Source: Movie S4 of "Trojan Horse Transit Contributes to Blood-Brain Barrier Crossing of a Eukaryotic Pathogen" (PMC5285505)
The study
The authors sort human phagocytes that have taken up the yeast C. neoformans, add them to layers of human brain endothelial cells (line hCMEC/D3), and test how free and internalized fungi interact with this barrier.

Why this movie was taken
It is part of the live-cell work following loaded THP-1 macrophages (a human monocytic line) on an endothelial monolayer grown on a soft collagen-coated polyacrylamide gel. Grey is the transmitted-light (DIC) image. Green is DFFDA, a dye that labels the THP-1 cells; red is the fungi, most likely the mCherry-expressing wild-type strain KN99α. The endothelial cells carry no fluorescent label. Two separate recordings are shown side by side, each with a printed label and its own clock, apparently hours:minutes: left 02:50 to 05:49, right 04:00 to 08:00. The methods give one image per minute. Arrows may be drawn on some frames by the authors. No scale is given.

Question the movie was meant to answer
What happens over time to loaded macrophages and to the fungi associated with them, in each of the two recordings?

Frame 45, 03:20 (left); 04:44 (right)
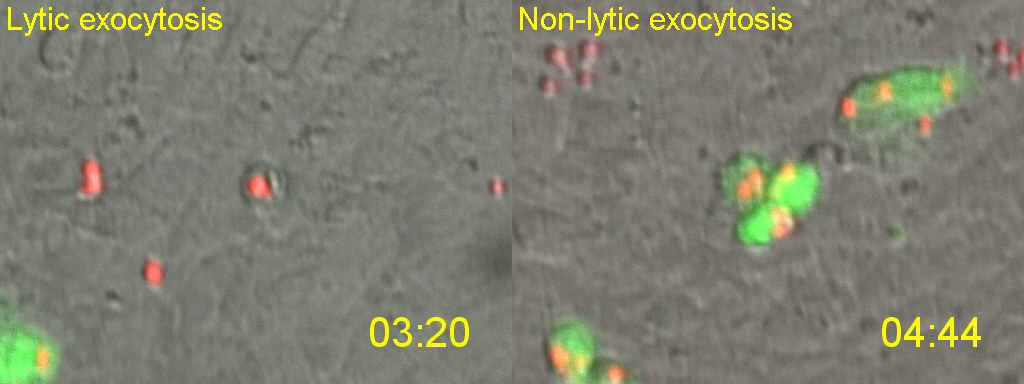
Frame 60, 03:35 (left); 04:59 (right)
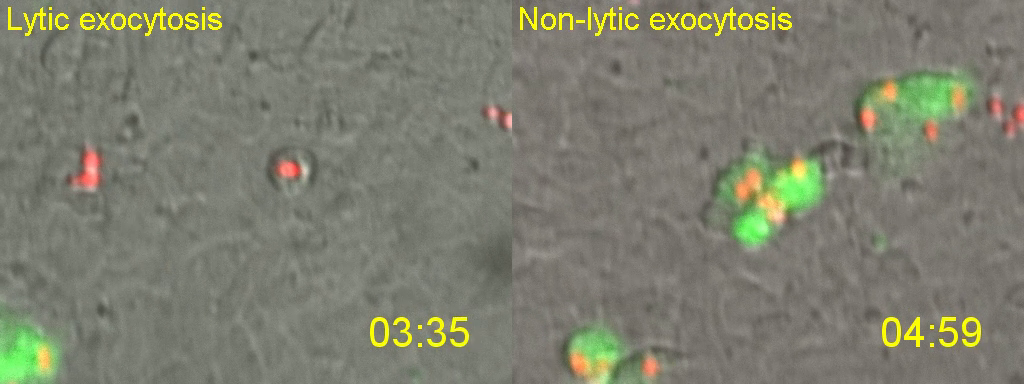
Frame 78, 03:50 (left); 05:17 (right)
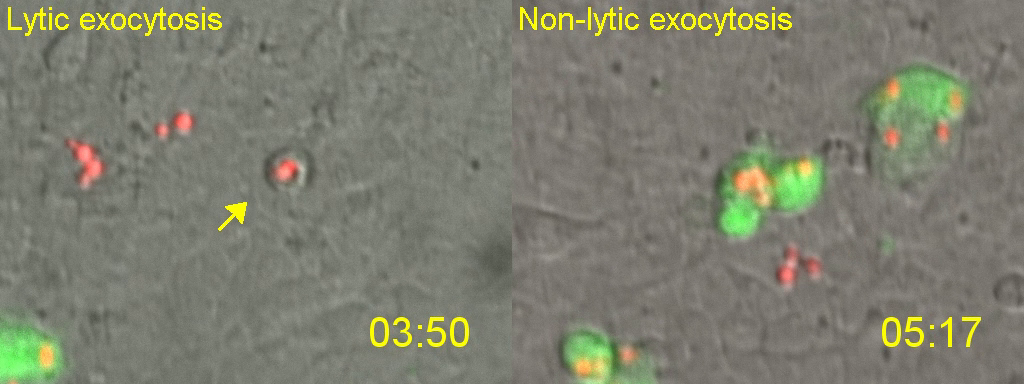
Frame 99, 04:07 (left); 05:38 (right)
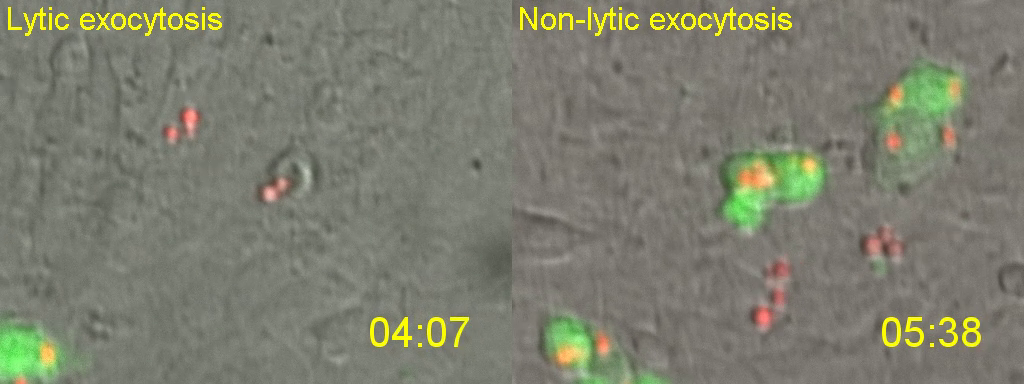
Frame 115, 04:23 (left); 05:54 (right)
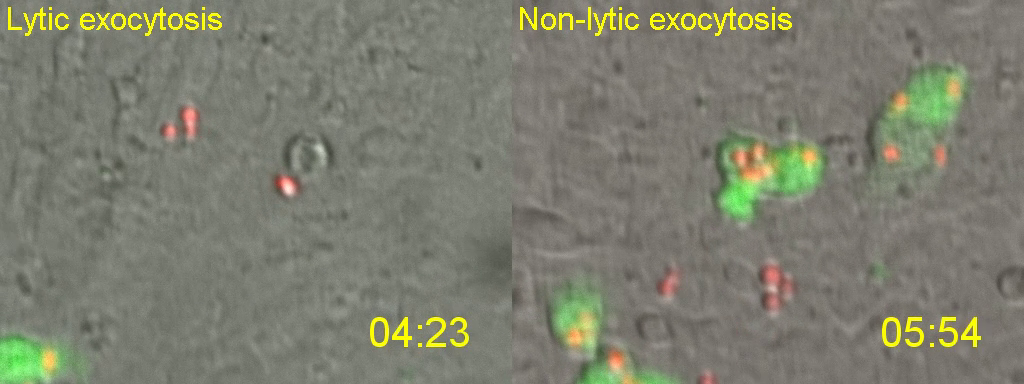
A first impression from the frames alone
Possible hand-over of yeasts to the cell that expels cargo an hour later. Yeasts overlap the lowest macrophage strongly at 04:14 to 04:35, stand at its flank from 04:42, then lie at the cell junction and merge with the dim cell's clump at 05:03 to 05:10. The lowest cell then shows no clear cargo to the end, and the dim cell expels part of the enlarged clump at about 06:05 to 06:08. Cell-to-cell transfer is known in this system. Receipt of extra cargo followed by expulsion from the recipient would link two escape routes. Causation is a guess, and the yeasts may have been surface-bound or always belonged to the dim cell.

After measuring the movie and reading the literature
Yeasts pass between macrophages, then some are expelled
In one filmed event, a clump of yeasts shifts from a bright macrophage to a dim neighbour that already held yeasts, and an hour later the neighbour pushes out about a third of the combined load, a sequence first described in 2007 and not shown here to be cause and effect.

What cannot be tested comes first. With no depth information, no outside-only stain and no separate labels, this movie cannot show that the yeasts were inside the first cell, nor that receiving them made the second expel cargo. There is one event.

The observation itself is sound. Three touching macrophages each start with their own red yeast group. The group of the lowest, bright cell overlaps its body at 04:14-04:35, moves to its flank around 04:42, and by about 05:10 has joined the yeasts of the dim neighbour. Minute-by-minute frames show continuous motion, and the only freeze, the authors' arrow pause, comes later. The two yeast groups approach from 49 to 22 pixels, and red in the lower cell's outline falls from 49,000-62,000 to about 5,000 or less. The third cell keeps its yeast. At about 06:05-06:08 the dim cell expels two yeasts and a small satellite, roughly 35% of the clump.

Hand-over is the best reading. Macrophages had been sorted to remove any with external fungi, and the moving yeasts never show the near-zero green of the expelled ones. Against it, green is clipped, and glow from bright neighbours could supply much of that green. Direct passage therefore cannot be told from exit followed at once by engulfment. A link to the expulsion is weaker still. The first yeast out was probably one of the dim cell's own, and a second attempt to follow every yeast failed because they fuse into one blob for nearly twenty frames. Non-lytic exit is common here anyway, 26% of recorded events.

It did not repeat in 0 of 4 other movies sampled. In Movie S7, the one clear contact between loaded macrophages, cargo stayed put. Movie S5 shows delivery to an endothelial cell.

The paper presents this recording only as non-lytic escape, and none of Figs 5, 6, S1 or S3 shows the earlier shift. The biology is known. Ma and colleagues reported in 2007 that three of four transfers between human macrophages were followed by expulsion, and Alvarez and Casadevall that transfer was often followed by extrusion. What is left is one variant: a recipient that was already loaded and released part of a mixed load. Separately coloured donor and recipient yeasts, counted over many contacts, would test it.

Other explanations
The first three compete as accounts of where L was; the last concerns the link only.

1. Yeasts on the lower cell's surface, or expelled by it, then engulfed by the dim cell: about 0.35. For: they bulge from the flank and look pinkish; external fungi occur before sorting (roughly 13 per 100 cells against about 60 internal at the loading used, read from Fig S1B). Against: green at L is 42-86 at 3-9 px from bright cores, above one-sided glow at several points (80 against about 13-20 at frame 60; 71 against about 16-20 at frame 68), while expelled yeasts read about 0. Two bright cells flank L and the expelled yeasts lay about 23 px from the bright core, so this comparison is not decisive.
2. Yeasts always in or on the dim cell, under or over the lower cell: about 0.15. Against: at frame 1 L is 49 px from D and follows the lower cell for about 40 min. A thin, poorly labelled extension of the dim cell cannot be excluded, and very faint cell outlines are visible nearby.
3. Yeasts belonged to the upper-right bright cell: about 0.1. For: L touches it at frame 1 and a faint red strand joins them until about frame 50. Against: by frame 36 L is about 10 px from the lower cell's centroid and about 40 px from the upper-right one's; U is stable.
4. Focus, overlap or editing artefact: under 0.05.
5. Expulsion unrelated to receipt: about 0.7. The source counts non-lytic exocytosis in 26% of recorded events.

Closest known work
Nearest: PMC1976318 (Ma 2007, opened). Lateral transfer between human primary macrophages, completed within ten minutes of membrane fusion; three of four transfers were followed by yeast expulsion. Same sequence as here. Differs: recipients described as uninfected.

PMC1988836 (Alvarez & Casadevall 2007, opened). Murine transfer in about 2% of infected cells, "often followed by the extrusion of the transferred cryptococcal cell"; confocal images show loaded macrophages fused and sharing yeasts.

PMC2670303 (opened). 2 spread and 6 extrusion events among 27 infected human monocytes.

PMC9302974 (opened). Dragotcytosis as sequential expulsion and phagocytosis; frequencies of the two exits correlate (Spearman P = 0.025; Pearson P = 0.055).

PMC7692806 (review, opened). States the expulsion-then-uptake debate.

Left as new: only that the recipient was already loaded and released part of a mixed load (n = 1).

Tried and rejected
Proving L was inside from dye exclusion: clipped green and glow to about 10 px.

Lower-cell shrinkage as a sign of cargo loss: area falls from 1469 to about 1050 px, but mostly by frame 22, before the transfer, so it goes against using it.

Following single yeasts from merger to expulsion: failed twice, every second frame and every frame at 82-113.

A second transfer in the right-hand bright/dim pair: yeasts already lie at that border at frame 1 and shift within or between very faint cells.

Total red as a conservation test: drifts with focus.

Movie S7 as a repeat: two red groups stay separate through contact; their red above threshold falls slightly (55,000 to 53,000) and from 11,000 to 5,800, with no gain in the neighbour.

